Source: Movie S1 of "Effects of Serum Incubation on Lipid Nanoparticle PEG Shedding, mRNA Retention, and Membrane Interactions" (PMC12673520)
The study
The authors image single mRNA-loaded LNPs by fluorescence microscopy to ask how incubation in 10% fetal bovine serum affects the particles and their interaction with an anionic supported lipid bilayer, a simple cell-free mimic of the late endosomal membrane. No cells are filmed.

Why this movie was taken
It records LNPs being tethered to the bilayer, before later mobility and pH experiments. The bilayer (POPC, BMP, NBD-lipid and biotin-lipid) lies on nanoporous silica on the floor of a microfluidic channel and carries NeutrAvidin, which can capture biotin-bearing LNPs flowed in at 5 µL/min (about 5 µg/mL mRNA, room temperature). Green shows the LNP lipid dye Rhod-DOPE, imaged by TIRF, which lights mainly what is close to the surface. Left panel: pristine LNPs, kept 3 h in pH 7.4 buffer. Right panel: LNPs preincubated 3 h in 10% serum. The printed clock runs from 0 to 105 s over 22 frames, about 5 s apart. Scale bar 10 µm.

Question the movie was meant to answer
How does the number of LNPs on the membrane change over time, and does it differ between the two treatments?

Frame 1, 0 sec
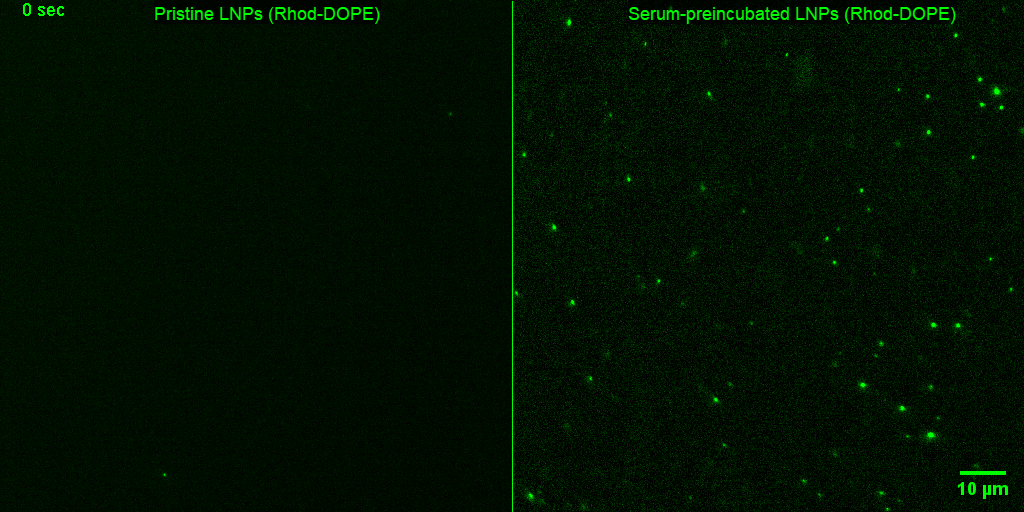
The system is a cell-free capture assay. A supported bilayer of POPC and the anionic lipid BMP imitates the late endosomal membrane, and NeutrAvidin on its biotin-lipids can bridge to biotin on mRNA-loaded LNPs arriving by flow and diffusion. Capture here should rest mainly on that bridge rather than on attraction to BMP: in a related assay with an ionizable lipid that is neutral near pH 7, LNPs at pH 7.5 hardly bound an anionic bilayer without it (PMC9798854). Serum could alter capture in several ways. Adsorbed proteins may mask biotin, lipids may be lost or particle size change, and free biotin, which serum samples can contain and which occupies streptavidin-type sites (PMC9187662), could be carried along and block the NeutrAvidin. The experiment asks how the number of LNPs at the membrane grows with and without that exposure.

At clock zero the pristine membrane is almost unoccupied, with only about two faint Rhod-DOPE spots. The serum-treated membrane already holds about 55-65 LNPs, sharp and unevenly bright, plus dimmer, blurred ones that are probably moving or lying deeper in the evanescent field. The brightest may be clusters or dye-rich particles. A single frame cannot show which are tethered.

This head start does not show that serum speeds binding: the serum-treated particles may simply have reached this field before recording began. Accumulation from here on is the fairer comparison, and the grainier serum background suggests different display scaling, so brightness should not be compared between panels.

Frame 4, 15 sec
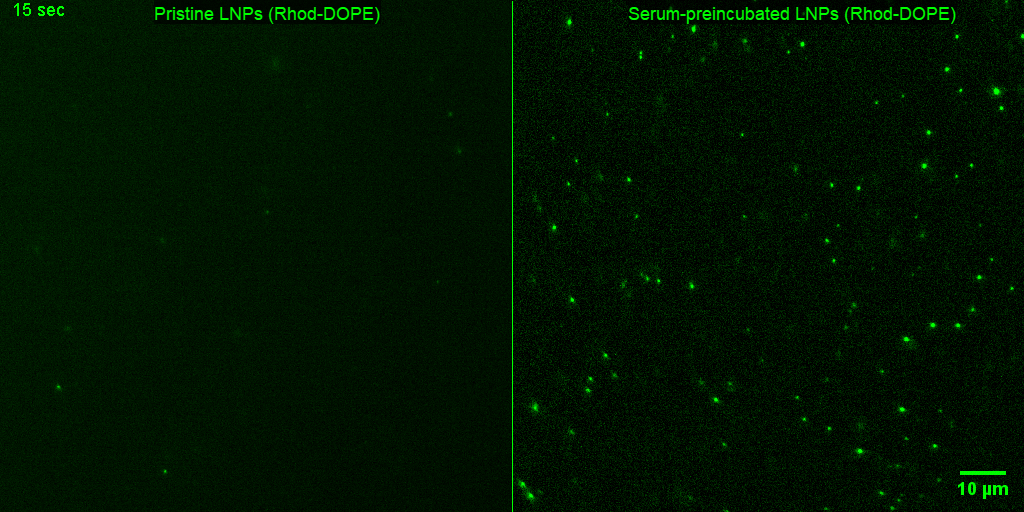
LNPs are now being captured on both membranes, and the pristine particles seem to be just reaching their field. The two original pristine spots have stayed in place, and a few sharp Rhod-DOPE spots have joined them, along with several blurred ones, mostly by 15 s. Blurred spots are probably LNPs still diffusing through the evanescent field. The pristine background haze rises by roughly 40% while the serum background stays level, as expected if labelled particles are only now filling the solution above the pristine membrane. This supports the view that the serum panel's head start partly reflects arrival time.

On the serum side, many LNPs hold position throughout, including the brightest near the upper edge, so they are firmly attached, presumably by biotin-NeutrAvidin though nonspecific sticking is possible. Others vanish or relocate while new ones appear. The count rises by about half within the first 5 s, then holds at roughly 85-105 to 15 s. Two bright spots appear to shift about 6 µm the same way in the first 5 s, and the larger seems to move a similar distance again by 10 s. Flow may be dragging loosely held or membrane-linked particles, but 5 s sampling makes their identity uncertain.

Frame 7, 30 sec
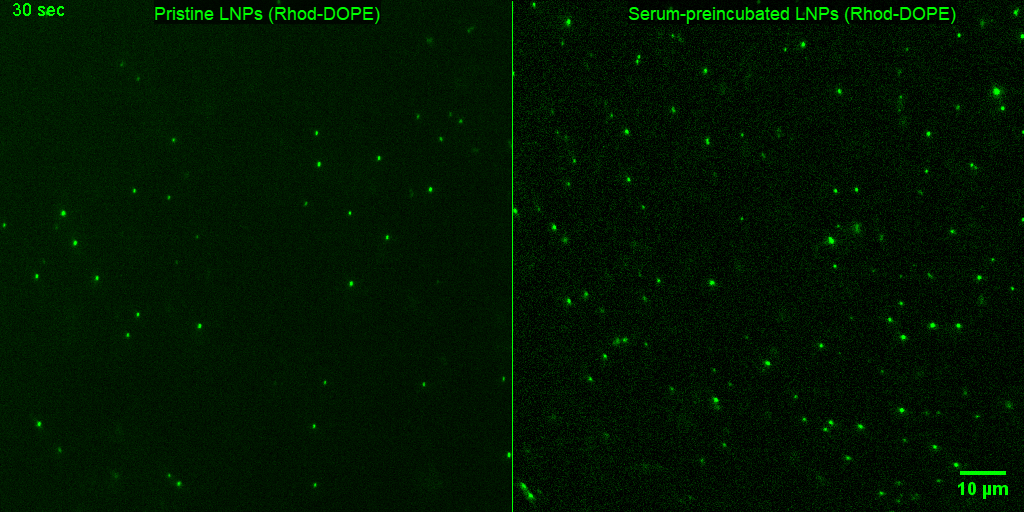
Pristine LNPs are now being captured quickly. Their membrane goes from about 5 sharp Rhod-DOPE spots at 15 s to roughly 35-40, with most of the rise after 20 s. About half of the spots seen at 25 s, and more of the bright ones, are still in place at 30 s. That persistence points to tethering, presumably by biotin-NeutrAvidin, and the delayed rise fits particles reaching the field late. Both original pristine spots are still at their sites, so these two have been held for at least 30 s; the lower one has gained a brighter neighbour by 30 s.

The serum-treated membrane still holds about three times as many LNPs, and its total rises only by about a fifth. Long-lived spots, including the brightest, coexist with others that disappear or appear within 5 s, so short visits largely balance. Masked or lost biotin, or NeutrAvidin already filled by free serum biotin, could weaken capture, but free particles passing through the evanescent field would look similar. One stationary spot right of centre enlarges by 30 s, possibly as a second LNP lands beside it.

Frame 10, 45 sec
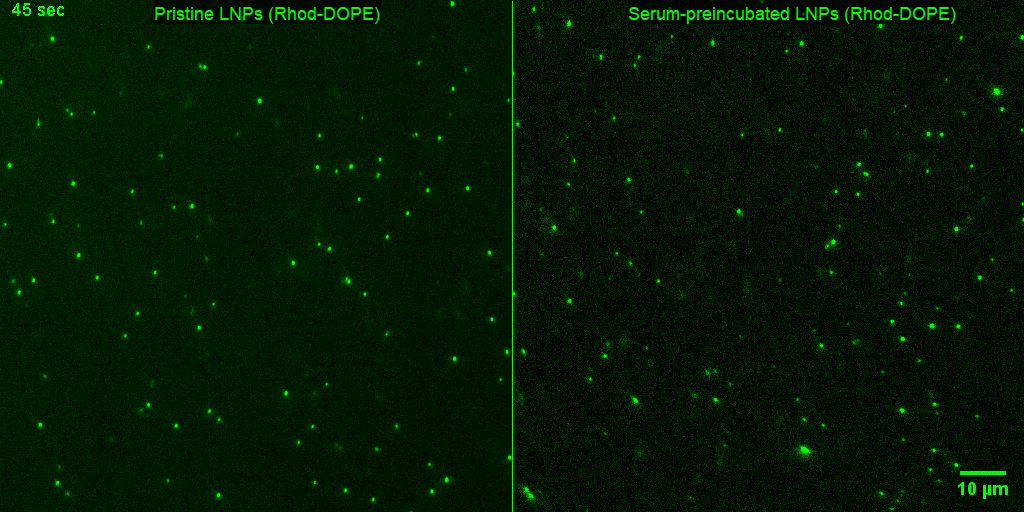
Pristine LNPs keep accumulating because arrivals that take hold add to those already there. Their sharp Rhod-DOPE spots rise steadily from about 35-40 to 80-90, approaching the serum panel, which still has slightly more once its dim spots are counted. More than half of the LNPs present at 30 s remain near their original sites, but some shift slightly in different directions, and one left of centre creeps by 2-3 µm. Such independent movement probably reflects tethers diffusing with lipids in a fluid bilayer, rather than stage drift or flow.

Serum-treated LNPs show no net gain and perhaps a small loss. Two bright spots near the centre are gone by 35 s while others arrive, so brief visits still offset captures. This weakens late arrival as the full explanation for the difference and fits masked or lost biotin, or NeutrAvidin blocked by free serum biotin, though unequal particle supply remains possible. A large, bright object lands by 35 s and stays, possibly a cluster. The enlarged spot right of centre now resolves into a close pair with a shifting partner, supporting a second LNP beside it.

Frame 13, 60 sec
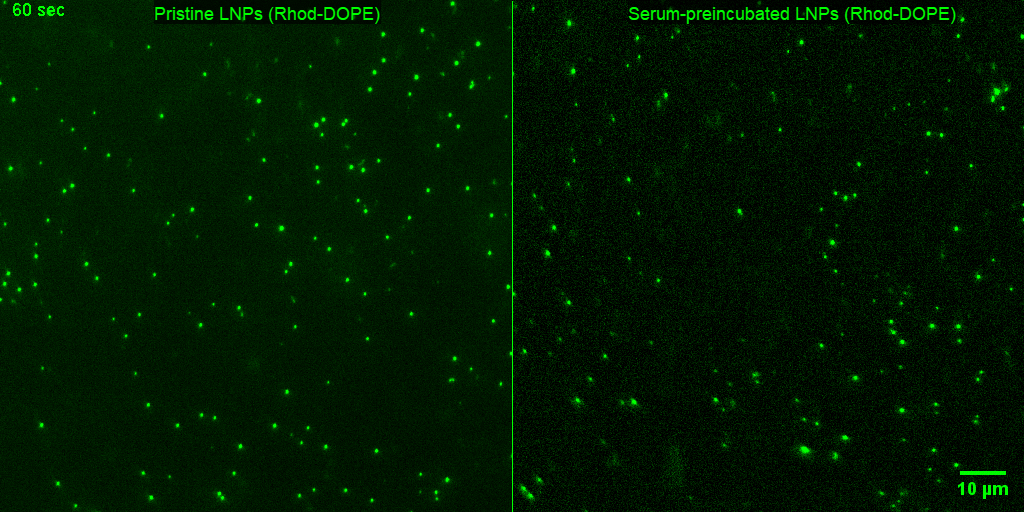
Pristine LNPs continue to be captured, with no sign yet that binding sites are running out. Their sharp Rhod-DOPE spots rise from 80-90 to roughly 135-150 and have now drawn level with the serum-treated ones. Most LNPs followed through the interval stay within about a micrometre of their sites, so new arrivals add to a retained population. Capture is not universal: one large, bright object appears on the left at 50 s and is gone by 55 s, probably a passing aggregate.

Serum-treated LNPs now gain modestly, from roughly 95-120 to 125-155, through continued turnover. Some clearly can attach: one arrives by 50 s beside an established bright spot on the left of the field, and both remain. A nearby particle seen at 55 s is gone by 60 s. This mixture suggests serum reduces the fraction of arrivals that bind durably, perhaps through masked or lost biotin or blocked NeutrAvidin, though particle supply is unmeasured. By 60 s the bright object near the upper edge has several neighbours, either newly landed LNPs or a loose cluster.

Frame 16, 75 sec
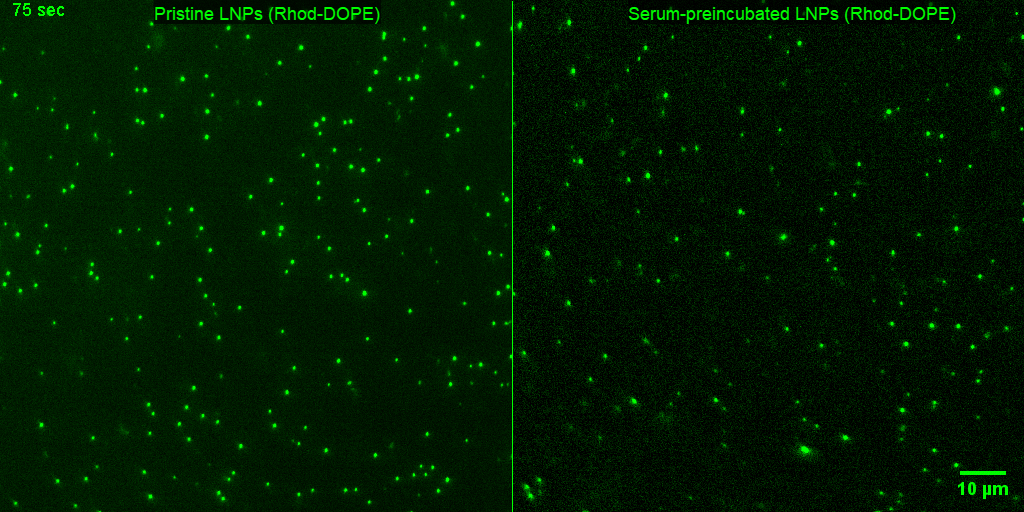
Capture of pristine LNPs continues without slowing, so the rate is probably limited by how fast particles reach the bilayer rather than by free NeutrAvidin. Their sharp Rhod-DOPE spots rise from roughly 135-150 to about 200-220, and they now clearly outnumber the serum-treated LNPs. They still average only about one per 50-60 µm², so crowding should be negligible. Most LNPs present at 60 s remain near their sites, and two that land beside an earlier one by 70 s are still there at 75 s. A large, diffuse object on the right at 70 s is gone by 75 s, while the LNP already anchored beneath it stays, which fits an untethered aggregate drifting past.

Serum-treated LNPs again show turnover with little net gain. Several remain, including the large object from 35 s, but most neighbours of the bright object near the upper edge are gone by 65 s, so they were probably brief visitors rather than durable captures. The widening gap thus probably reflects how often an arrival becomes anchored, not only how many arrive, although differences in particle supply cannot be excluded.

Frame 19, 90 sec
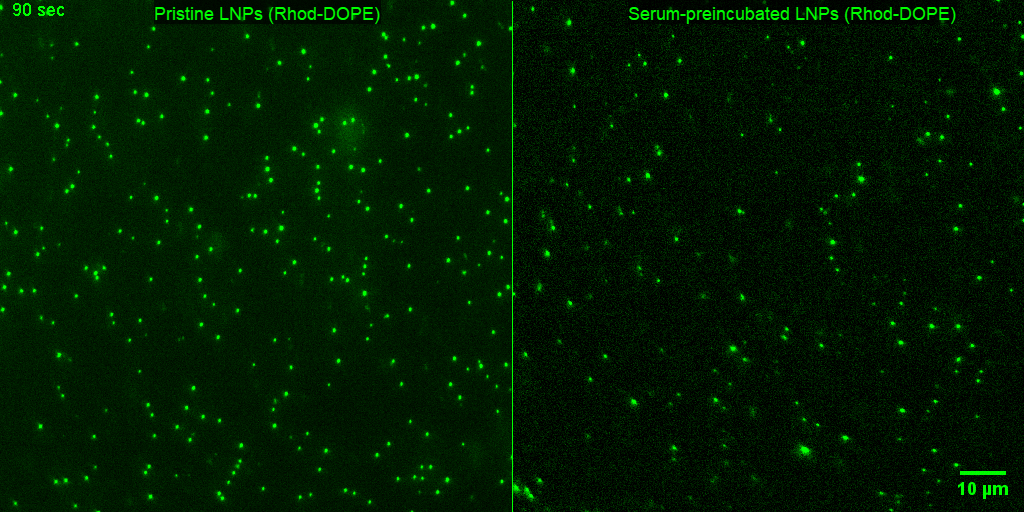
Pristine LNPs are still being captured faster than they leave, with no plateau and no measurable slowing. Their sharp Rhod-DOPE spots rise from about 200-220 to roughly 255-270, the same gain of about 3-4 per second as before. Retention still drives the gain: over three-quarters of the LNPs present at 75 s are within about a micrometre of their sites at 90 s. Two new LNPs join an earlier one above the centre by 85 s, and all three remain at 90 s. A short row near the lower edge also consists mostly of LNPs already in place at 80 s, with two dimmer ones added at 90 s that cannot yet be counted as durable. A broad haze surrounds two established LNPs at 90 s, probably an aggregate above the focal plane.

Serum-treated LNPs rise only by about a tenth, through exchange. The bright spot above centre is gone by 80 s, while another to its upper right appears then and persists to 90 s. Serum therefore still permits lasting attachment, but few arrivals achieve it, as expected if fewer encounters find both an exposed biotin and a free NeutrAvidin site.

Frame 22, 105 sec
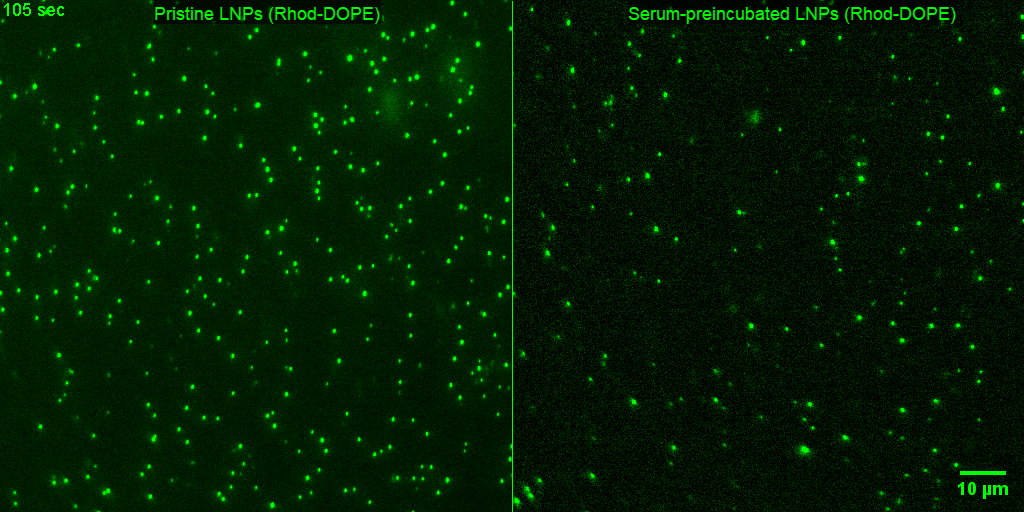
Pristine LNPs are still accumulating when the movie ends, rising from about 255-270 sharp Rhod-DOPE spots to roughly 305-330. The gain stays near 3-4 LNPs per second, so neither slowing nor saturation is seen. Retention remains strong: a fourth LNP joins another established trio, nearer the upper edge, by 95 s, and all four stay to 105 s. The older members of the short row near the lower edge hold their places, while the two added at 90 s no longer sit there by 95 s, so the row was mainly durable captures with brief additions. The haze around two established LNPs also clears by then while both LNPs remain, supporting a passing aggregate.

Serum-treated LNPs still show exchange without clear net gain. The bright spot below centre is gone by 95 s, while the large long-lived object persists and other LNPs arrive.

Overall, the pristine population grows from two spots to more than 300, whereas the serum population rises about 2.5-fold from its head start and, from 20 s on, gains LNPs four to five times more slowly. About half of new pristine spots are still traceable 5 s later, against a fifth of serum-treated ones, yet LNPs already held for 10 s stay equally well in both (about 93% over a further 15 s). Serum thus seems to lower the chance of becoming anchored rather than loosen established bonds. That fits NeutrAvidin blocked by free serum biotin or biotin masked on the particle, though biotin-lipid loss and unequal particle supply remain possible.

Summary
LNPs reach an endosome-like bilayer by flow and diffusion, and NeutrAvidin can hold those bearing accessible biotin. Near neutral pH the ionizable lipid should be mostly uncharged, so biotin probably matters more than attraction to BMP. TIRF reports Rhod-DOPE close to the membrane, whether bound or passing.

Pristine LNPs began at about two spots and, after a lag while labelled particles filled the channel, accumulated almost linearly from about 20 s at 3-4 per second: roughly 35-40 by 30 s, 135-150 by 60 s, 200-220 by 75 s and 305-330 by 105 s. No slowing or plateau was seen.

Serum-treated LNPs began at 55-65, jumped to 85-100 within 5 s, then rose slowly with heavy turnover to about 125-155 by 60 s and 150-180 by 105 s. From 20 s the gain was about 0.8 per second. About 30 LNPs, including the bright particle near the upper right, held throughout, and the number already held for at least 10 s rose from about 46 at 15 s to 112 at 105 s. Pristine LNPs drew level at about 60 s and clearly outnumbered them by 75 s.

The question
The movie clearly answers the descriptive part. Both populations grow, but pristine LNPs accumulate four to five times faster, overcoming the serum panel's head start. The frames at 0 and 30 s show the serum lead, 60 s the crossover, and 75 and 105 s the widening gap.

It only partly answers how serum reduces tethering. New spots appear at fairly similar rates, but about half of pristine newcomers are still traceable 5 s later against a fifth of serum-treated ones. LNPs already held for 10 s persist equally well in both. Serum therefore seems to reduce the chance of anchoring rather than weaken established bonds. Free biotin carried in the serum could block NeutrAvidin (endogenous biotin interferes with streptavidin assays in this way, PMC9187662), and masked biotin or loss of biotin-lipid remain possible. Supply near the membrane is unmeasured, 5 s sampling cannot always separate capture from passage, different display scaling affects which dim particles are counted, and each treatment is shown in only one field.

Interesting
Serum-treated LNPs include both lasting and brief visitors. Patchy availability of free NeutrAvidin, or uneven protein coverage or biotin content, could explain this. I am fairly confident of the mixture but not its cause. Faster imaging could give dwell times. Pristine LNPs mixed with free biotin, and serum stripped of biotin, would separate blocked sites from changes in the particles; biotin-free LNPs would test specificity.

The serum population seems more uneven in size and brightness, with a large object present from 35 to 105 s. Serum may promote clustering, but I have low confidence: most pristine spots reach the top of the display range, which hides their spread, and apparent aggregates also pass over the pristine membrane. Matched exposure, nanoparticle tracking and mixing two dye-labelled batches before serum would test it.

Some retained pristine LNPs shift in different directions, and one crept 2-3 µm by 45 s. Most traceable LNPs in both panels move only a few tenths of a micrometre per 5 s, so serum does not obviously change mobility here. Tethers probably diffuse with bilayer lipids, perhaps more slowly with more links. My confidence is moderate for movement and low for link number. Single-particle tracking across biotin densities, alongside FRAP of the NBD-lipid, would test this.

